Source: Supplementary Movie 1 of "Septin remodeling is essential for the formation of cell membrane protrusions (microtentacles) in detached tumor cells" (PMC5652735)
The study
The authors work with cultured human tumour cell lines, mainly breast cancer cells. They compare cells attached to a surface with cells that have been detached, and ask what septins (GTP-binding cytoskeletal proteins) do in the formation of microtentacles, which are long, mostly microtubule-based protrusions of detached tumour cells.

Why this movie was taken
It is part of the basic description of septins during detachment. Live Hs578t breast cancer cells transiently express septin 7 tagged with GFP. Left panel: DIC (transmitted light, cell shape). Right panel: Sept7-GFP, spinning-disk confocal, shown in grey, brighter where there is more tagged septin. Not every cell need express the tag. The matching figure uses 10 mM EDTA, which binds calcium, to detach the cells; this is probably the treatment here, but the exact time of addition is not stated. The printed clock runs from 00:00 to 16:36, most likely min:s; 47 frames, so about 22 s apart if evenly spaced. No scale bar is visible in the frames supplied.

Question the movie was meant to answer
What happens to cell shape and to the distribution of septin 7 while the cells are being detached, and when?

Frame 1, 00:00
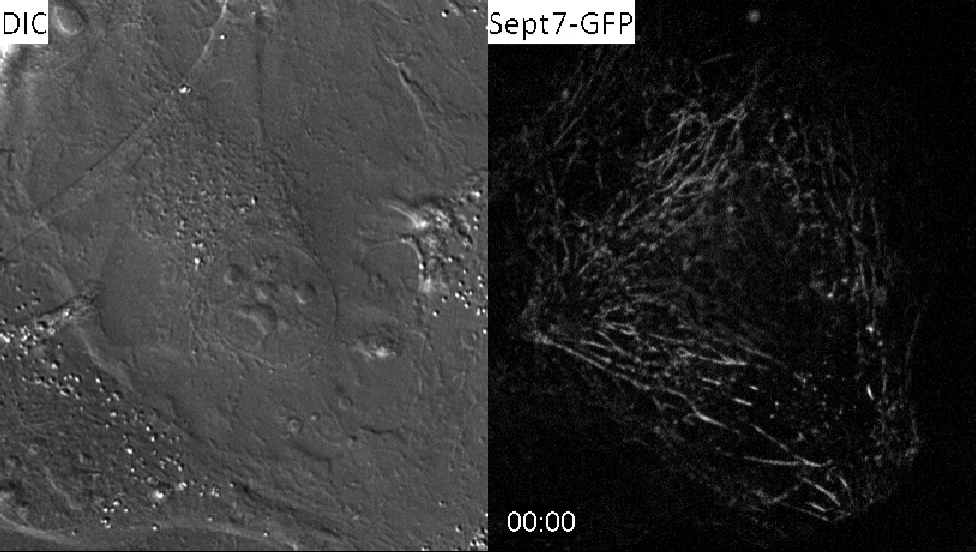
This Hs578t cell is still fully adherent, and its septin 7 is built into an extended filament network. The cell is so thin and spread that DIC barely resolves its margins, while its large oval nucleus, with several prominent nucleoli, lies flattened beside a field of granular organelles. Sept7-GFP forms long, gently curved fibres that skirt the nuclear region, run along the cell's flanks and converge on corners of the cell, with dots and short rods between them. A granule-rich neighbour overlaps one of these corners and gives only a faint, diffuse signal, about twice the background, so it probably expresses very little tag. A second granular neighbour, on the opposite side, shows none.

Septin 7 is known to join other septins in hetero-oligomers that polymerise into filaments. In other adherent cells these often follow actin stress fibres and sometimes microtubules. The straight bundles ending at corners suggest the stress-fibre pattern here, but neither actin nor microtubules are labelled.

Spreading normally balances actomyosin tension against integrin anchorage, which needs divalent cations. EDTA, the probable treatment, would remove those cations and weaken both integrin and cadherin adhesion, letting tension pull the cell inward. The experiment therefore asks whether the septin fibres persist, shorten or reorganise as anchorage is lost. No retraction or rounding of this cell is evident yet.

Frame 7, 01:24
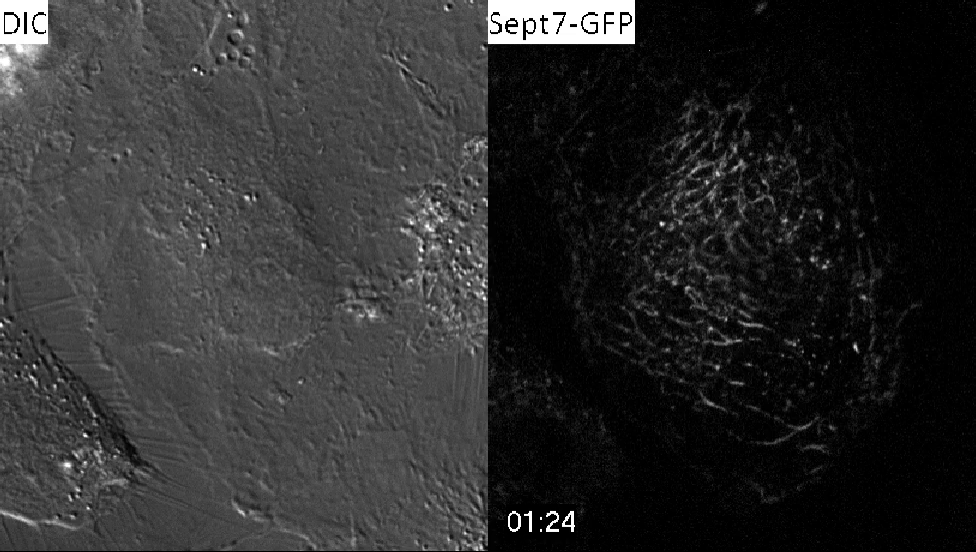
The cell has begun to lose its anchorage, and its septin network is being drawn inward with it. For about the first minute the outline and fibres barely change. Between 01:05 and 01:24 the corner beside the granule-rich neighbour pulls in and the opposite flank follows more weakly. The neighbour pulls back further than this cell does, and a gap opens between the two, crossed by fine parallel strands, probably retraction fibres still tethered to old adhesion sites or to the other cell. As it thickens, the neighbour's own faint Sept7-GFP becomes visible as a haze around a dark, probably nuclear, centre.

The abrupt onset in both cells suits adhesions failing under actomyosin tension, as expected if EDTA is now acting, though its addition is not marked. In the tracked cell Sept7-GFP remains filamentous, but the long straight bundles that converged on that corner give way to shorter, wavy and curved pieces, as if they had lost tension and buckled or broken. Septin fibres now also appear over the nuclear region. The nucleoli blur in DIC, so thickening of the cell or a focus shift may be bringing a different cortical layer into view, rather than new assembly.

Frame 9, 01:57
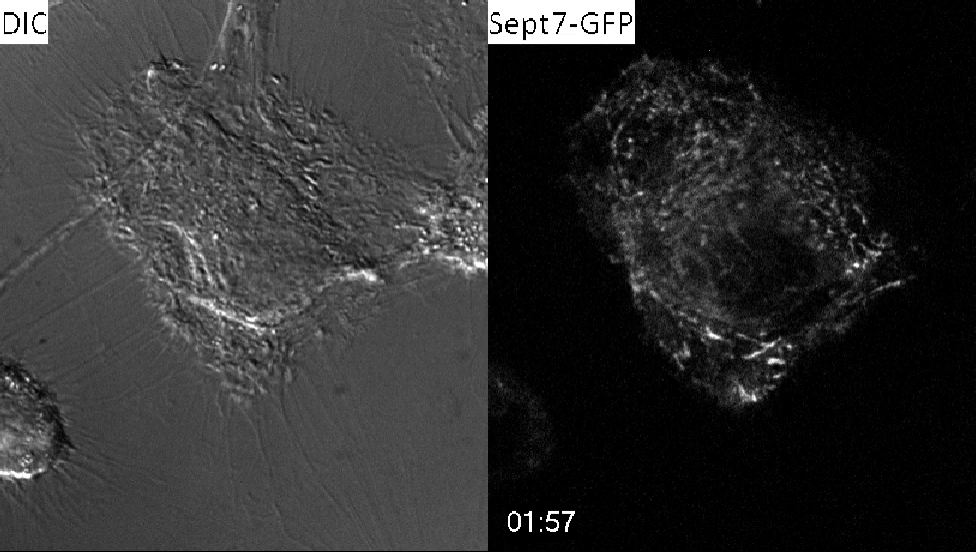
The cell now retracts from almost every side, and its septin network is compacted toward the margin. Retraction is moderate until 01:43, then accelerates within about 14 s, too fast for growth-driven remodelling and as expected when remaining adhesions fail together under actomyosin tension. That tension may be partly new: in HeLa cells, partial loss of adhesion itself triggers ROCK-dependent contractility, which strips further adhesions [PMC10165398]. Fine retraction fibres mark the former footprint, and thicker strands still tether the cell to its surroundings. Its surface becomes rough and ridged, probably because membrane and cortex fold as spread area falls.

Sept7-GFP filaments over the nuclear region give way to haze around a dark area, probably the nucleus rising into the focal plane, so their loss may be partly optical. Short, bright rods and curved bundles persist along the flanks and at the corner pointing to the second, still-tethered neighbour, suggesting existing filaments are gathered there. Retraction fibres show little detectable septin.

The granule-rich neighbour across the gap also rounds up. Its Sept7-GFP is much fainter, so retraction does not require strong expression of the tag.

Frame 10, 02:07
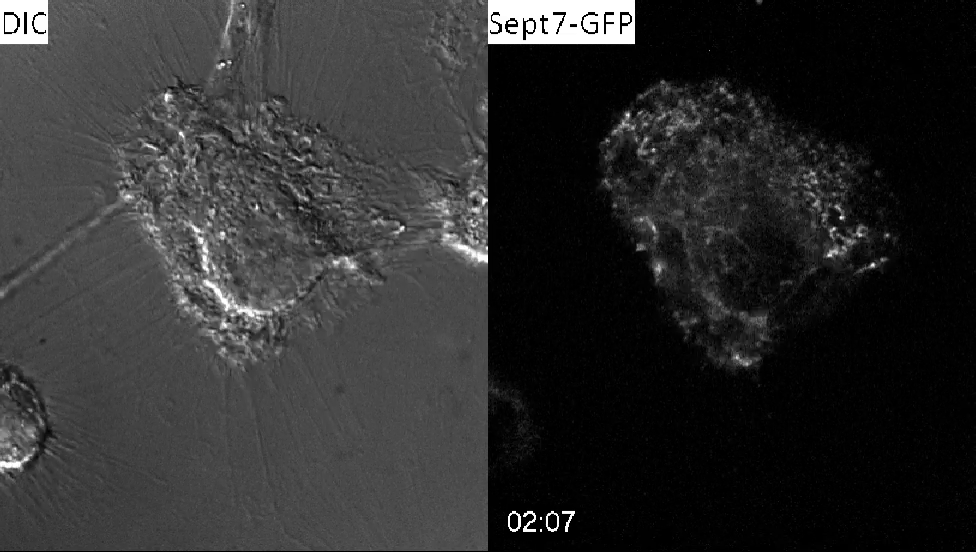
The cell continues its rapid collapse, and its septin network now loses much of its remaining long-range order. Within 10 s the margins facing open substrate draw in further, leaving longer retraction fibres over the old footprint. Thicker strands still tether it to its surroundings, so release is uneven. The surface grows more coarsely ridged around the nuclear region, as expected if membrane and cortex crumple faster than they can be remodelled.

Most of the straight Sept7-GFP rods along the flank below the nucleus give way to a diffuse band and patches. On the side facing the other, still-tethered neighbour, septin forms dots, hooks and small ring-like curls, with one straight piece left at the corner. In other cells, septin filaments curl into rings when actin bundles are disrupted; lost stress-fibre tension may do something similar here. Compaction and a rising focal plane could also hide intact filaments, so disassembly is not established. My earlier suggestion that flank bundles persist holds only partly.

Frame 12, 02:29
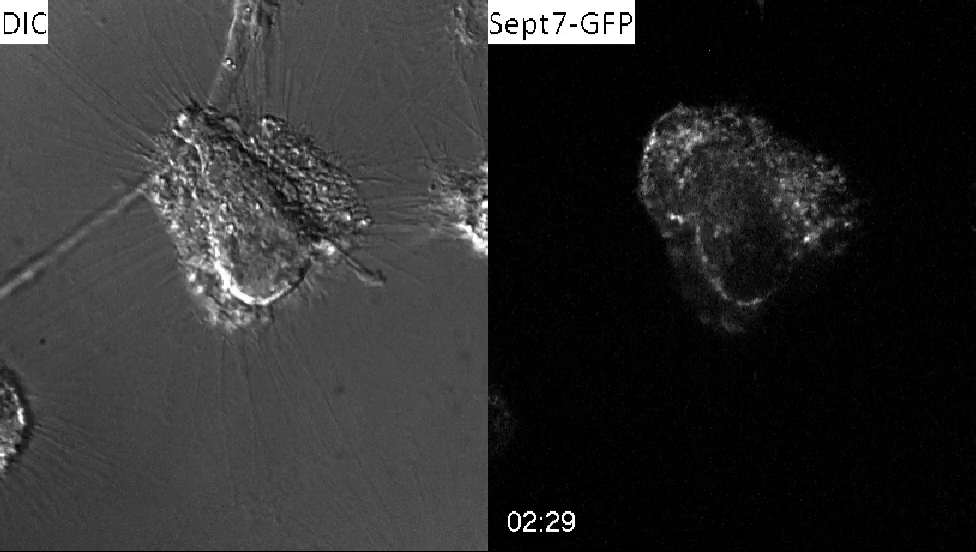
The cell is going from flat to domed, and part of its septin 7 now lies in a thin layer at the edge of the dome. The margins draw in faster before 02:17 than after it, so the fast collapse is starting to slow, probably because fewer adhesions remain to fail and tension has been spent. Fine retraction fibres surround the body, a short stub marks the old corner, and thicker tethers still hold on other sides.

The diffuse Sept7-GFP band beside the nucleus sharpens into a narrow arc matching the dome's steep edge in DIC, and a second line follows the rounded opposite margin. The confocal plane probably cuts the raised cortex edge-on there, so the earlier band need not have meant filament breakdown. A cortical location is likely, but a perinuclear layer is possible. The low lobe beyond the arc dims, probably out of focus. Near the old corner, most curls become dots and the straight piece fades, so stretched filaments are hardly detectable in this plane.

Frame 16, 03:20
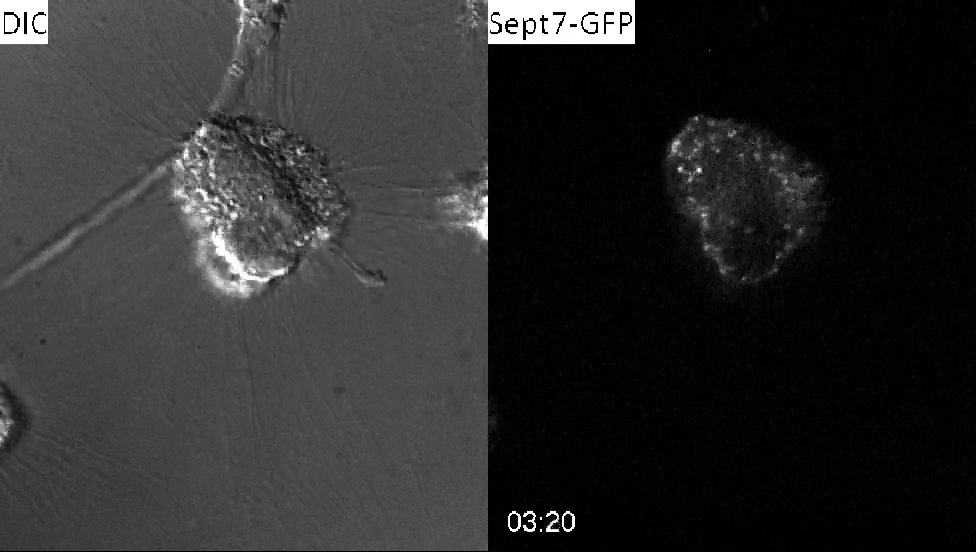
The cell keeps rounding, more slowly than before but still losing about a third of its projected area in 50 s, and its septin 7 changes from short bundles and a continuous layer to mostly separate dots. The low lobe gathers into a smoother, rounder bulge beside the dome, suggesting that residual cortical tension is pulling in the last spread cytoplasm as weak anchors yield. Two thick tethers still hold, and the stub at the old corner stays put while the body withdraws from it, so detachment is incomplete.

The Sept7-GFP arc moves in with the dome's edge, which supports a cortical location, but from about 02:59 it becomes beaded. Bright dots also replace the streaks and bundles on the tether side. Septin filaments may be breaking up or collapsing into small clusters as the actin cortex loses its stretched organisation; short filaments or rings seen end-on could look similar. Total signal in the plane falls by nearly half, but mostly because the section through the cell shrinks: signal per unit area drops only slightly. The cell is probably growing taller out of the plane, and release of septin into the cytosol is not established.

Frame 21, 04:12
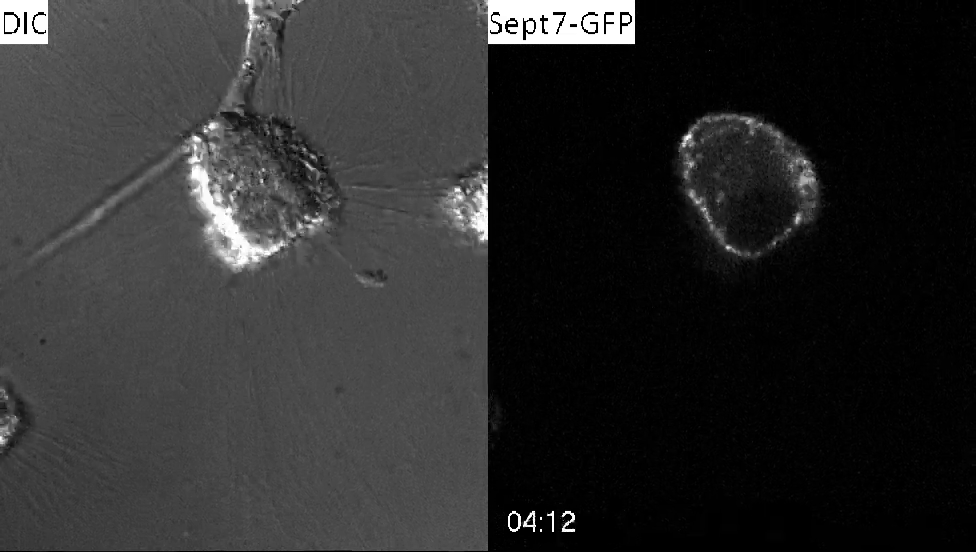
The cell is turning into a rounded body, and its septin 7 now lies mainly in a nearly continuous shell at the cortex. Between 03:20 and 03:52 the dots and beaded arc give way to a closed Sept7-GFP outline, which then changes little. The outline brightens while the interior does not. It follows the dome's edge in DIC and encloses both hazy cytoplasm and a darker, probably nuclear area, making a perinuclear layer unlikely. Septin filaments or short oligomers may be gathering on the shrinking actin cortex or membrane, but steeper walls cut edge-on by the confocal plane would also sharpen the outline. A broader patch persists on the side facing the tethered neighbour, perhaps where the cortex is still folded. The breakup into dots was therefore transient or partly optical.

Rounding remains slow as the low lobe is drawn in. The old-corner stub thins to a strand ending in a stationary remnant, and one thick tether fades from its far end, releasing or lifting out of focus. No microtentacles are evident.

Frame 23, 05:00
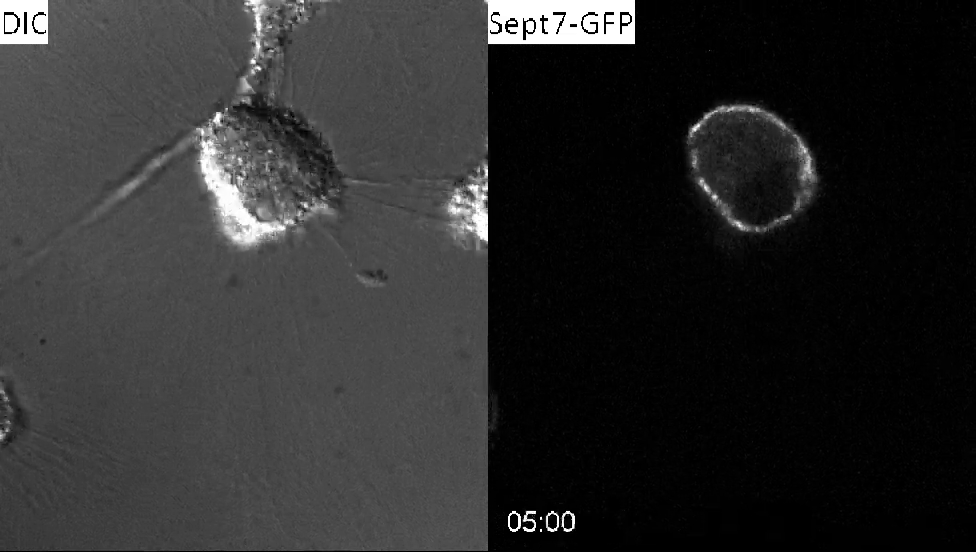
The cell is now compacting and smoothing its cortex, and septin 7 follows as a thinner, more even shell. Between 04:12 and 05:00 the Sept7-GFP outline becomes smaller and rounder. Most of this change comes from the low-lobe side, which draws in faster before 04:35 than after. The broad patch facing the neighbour narrows into the shell, and most of the remaining interior dots fade. This fits residual actomyosin tension pulling out folds and gathering septin into one cortical layer. Recruitment from the cytosol is possible, but a steeper wall in the confocal plane would also sharpen the rim.

The body shifts slightly toward its thickest tether while the low lobe withdraws, so uneven anchorage still steers rounding. Fine fibres to the neighbour and the strand to the old-corner remnant also persist. A small, smooth bulge appears near that strand's base by 04:35; it could be a bleb or leftover lamella, and no distinct septin layer follows it.

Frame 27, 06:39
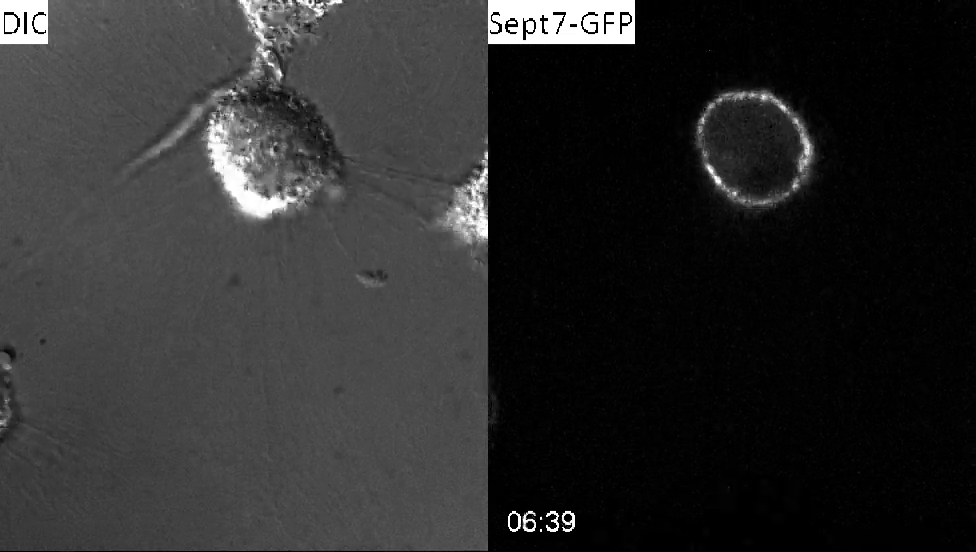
The cell completes most of its rounding here, and septin 7 stays in the cortical shell as it changes shape. The tilted, oval Sept7-GFP outline becomes about 15% smaller in area and almost circular by 06:39, while DIC shows the last shoulder of the low lobe merging into a smooth body. This fits residual cortical tension minimising surface irregularities once few anchors oppose it. The shell becomes evenly thin and remains finely beaded, somewhat brighter on the side facing the tethered neighbour, so septin is probably in clusters or short filaments too small to resolve rather than a uniform coat.

The body also moves along its thickest tether toward the cell above, and that link shortens, suggesting contraction between the two cells. The long side process loses much of its visible far end between 05:16 and 05:31, then changes more slowly, consistent with release and recoil or lifting. Its base now lies nearer the intercellular link, so it may not belong solely to this cell. The strand to the old-corner remnant becomes fainter. No microtentacles are evident.

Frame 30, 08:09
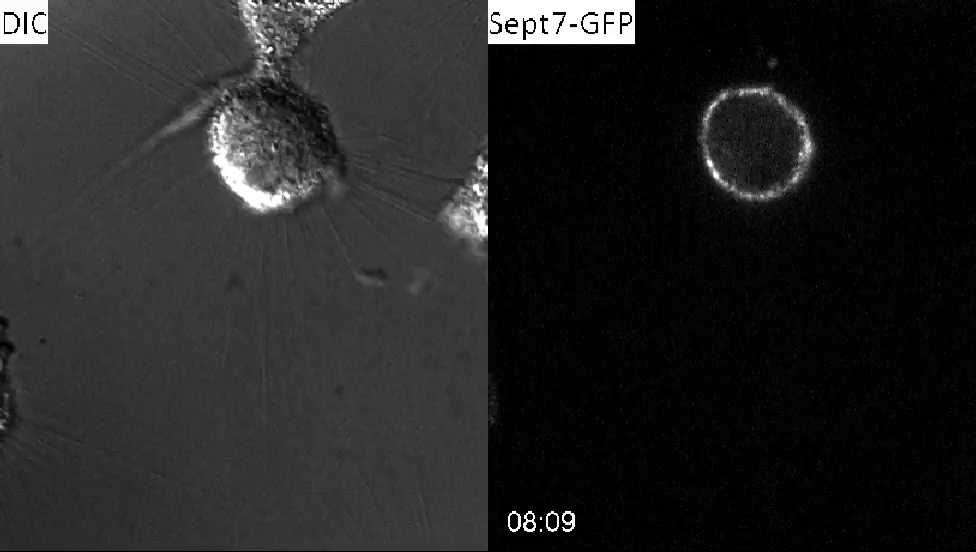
The cell has settled into a nearly stable rounded state, with septin 7 held in a cortical shell while thin anchors remain. The Sept7-GFP outline becomes only slightly rounder, and stays beaded and somewhat brighter toward the tethered neighbour. Little cortical tension is probably left to reshape the body, so the shell looks like a lasting arrangement rather than a passing stage of collapse.

By 08:09, many straight fibres are visible running to the neighbour and across the old footprint. Fibres around distant cells sharpen at the same time, so a focus shift toward the substrate best explains this, not new microtentacles. The strand to the old-corner remnant is clear again, so its earlier fading was optical and did not signal release. The fibres show no detectable septin, although weak signal could be missed.

The link to the cell above becomes shorter and broader, consistent with continued contraction between them. From 07:09 a faint Sept7-GFP dot appears beside it, which may be septin in that link or in the other cell.

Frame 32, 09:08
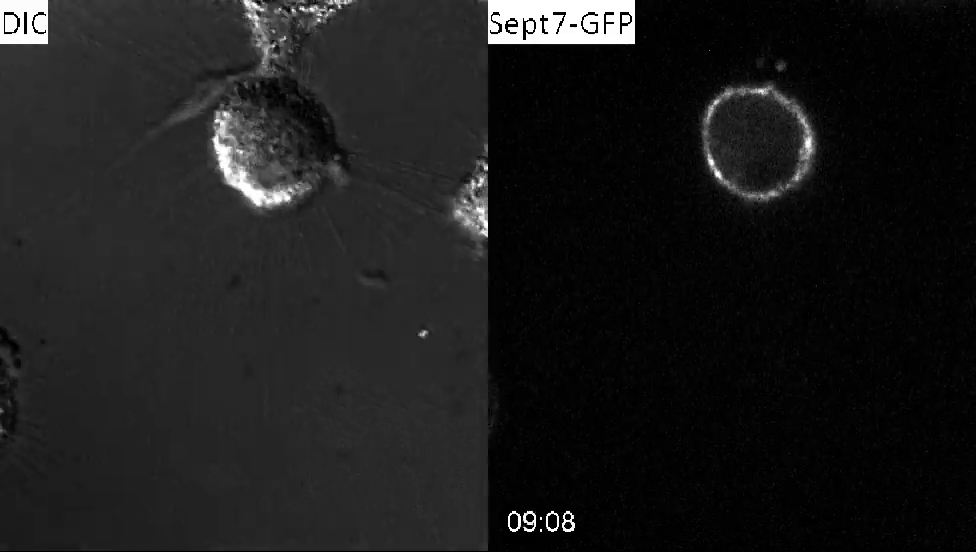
The cell holds its rounded state, and its septin 7 shell is essentially unchanged in size, position and shape. Nearly a minute without further shrinkage supports a steady cortical arrangement, probably with little unbalanced tension left to reshape the body. The Sept7-GFP rim stays patchy and brightest toward the tethered neighbour. It forms a slight peak toward the link with the cell above, perhaps where that attachment still pulls on the cortex.

Two faint Sept7-GFP dots now lie beyond the peak, where one was clear before. Septin may be clustered in the link or in the other cell, but small movements into the confocal plane would look the same.

The neighbour's edge withdraws slightly while fine fibres still bridge the gap, so weak retraction continues there. Most footprint fibres fade, but the transmitted light itself dims by over a quarter, distant fibres fade too and the strand to the old-corner remnant is faintly visible again, so dimmer light and focus explain this better than release. No microtentacles are evident.

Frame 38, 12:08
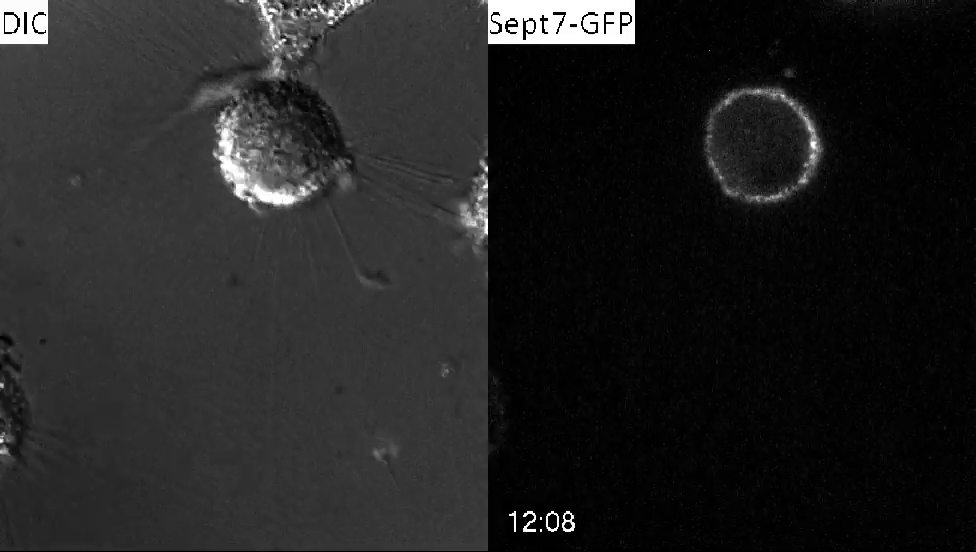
The cell keeps its rounded shape for another three minutes, but its septin 7 shell becomes clearly lopsided as its surface turns active. The Sept7-GFP outline barely changes in size and becomes slightly more circular as the small peak toward the cell above flattens. The rim facing the tethered neighbour holds its brightness, while the opposite rim loses over a third of its own, mostly between 09:38 and 11:08, and looks slightly broader. The neighbour-facing side goes from about 1.4 to 2 times as bright. Uniform bleaching cannot do this. Septin may be leaving that cortex, or the cortex there may be folding or tilting so that the confocal plane no longer cuts it edge-on.

From about 10:08, short knobs and spikes appear and change along the same fading margin. They could be small blebs, or folds and microvilli storing the membrane left over from spreading, and the timing suggests that the cortex is being locally remodelled. They are too short to call microtentacles, and no distinct septin extends into them.

Straight fibres to the neighbour and the whole strand to the old-corner remnant become clear. Fibres around distant cells sharpen too, so refocusing and recovering light explain this better than growth, and thin anchors evidently persist. The long side process loses more of its visible far end, through withdrawal or lifting.

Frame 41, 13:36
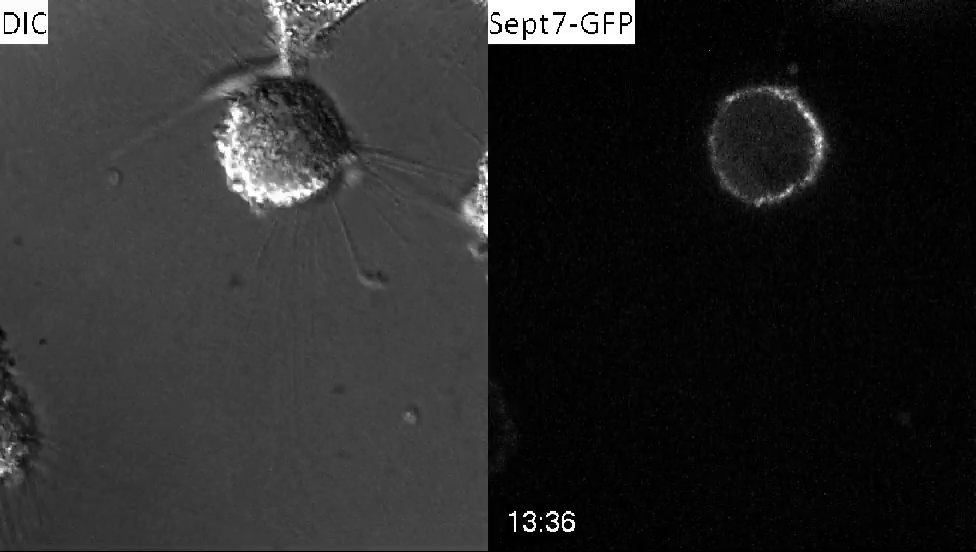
The tracked cell remains in its rounded state, with septin 7 still in the cortical shell, while the less rounded cell above it keeps retracting. That cell's side margin draws in steadily, narrowing the column that joins it to the tracked cell. The junction and the rounded body shift slightly the same way, so the link still bears force. The Sept7-GFP shell barely changes in size but ends slightly less regular, perhaps from this pull or ongoing surface activity. It stays beaded and brightest toward the tethered neighbour. The already faint opposite side fades a little further, chiefly on the stretch nearer the cell above, which could reflect redistribution or a tilt of the cortex in the confocal plane.

Short knobs and a rough texture persist along that faint margin, probably folded reserve membrane, without distinct septin in them. The long side process is traceable far out again as other fibres sharpen, so its earlier apparent loss was at least partly focal rather than withdrawal. Straight fibres still run to the neighbour and the old-corner remnant. They match existing anchors, and no free microtentacles are evident.

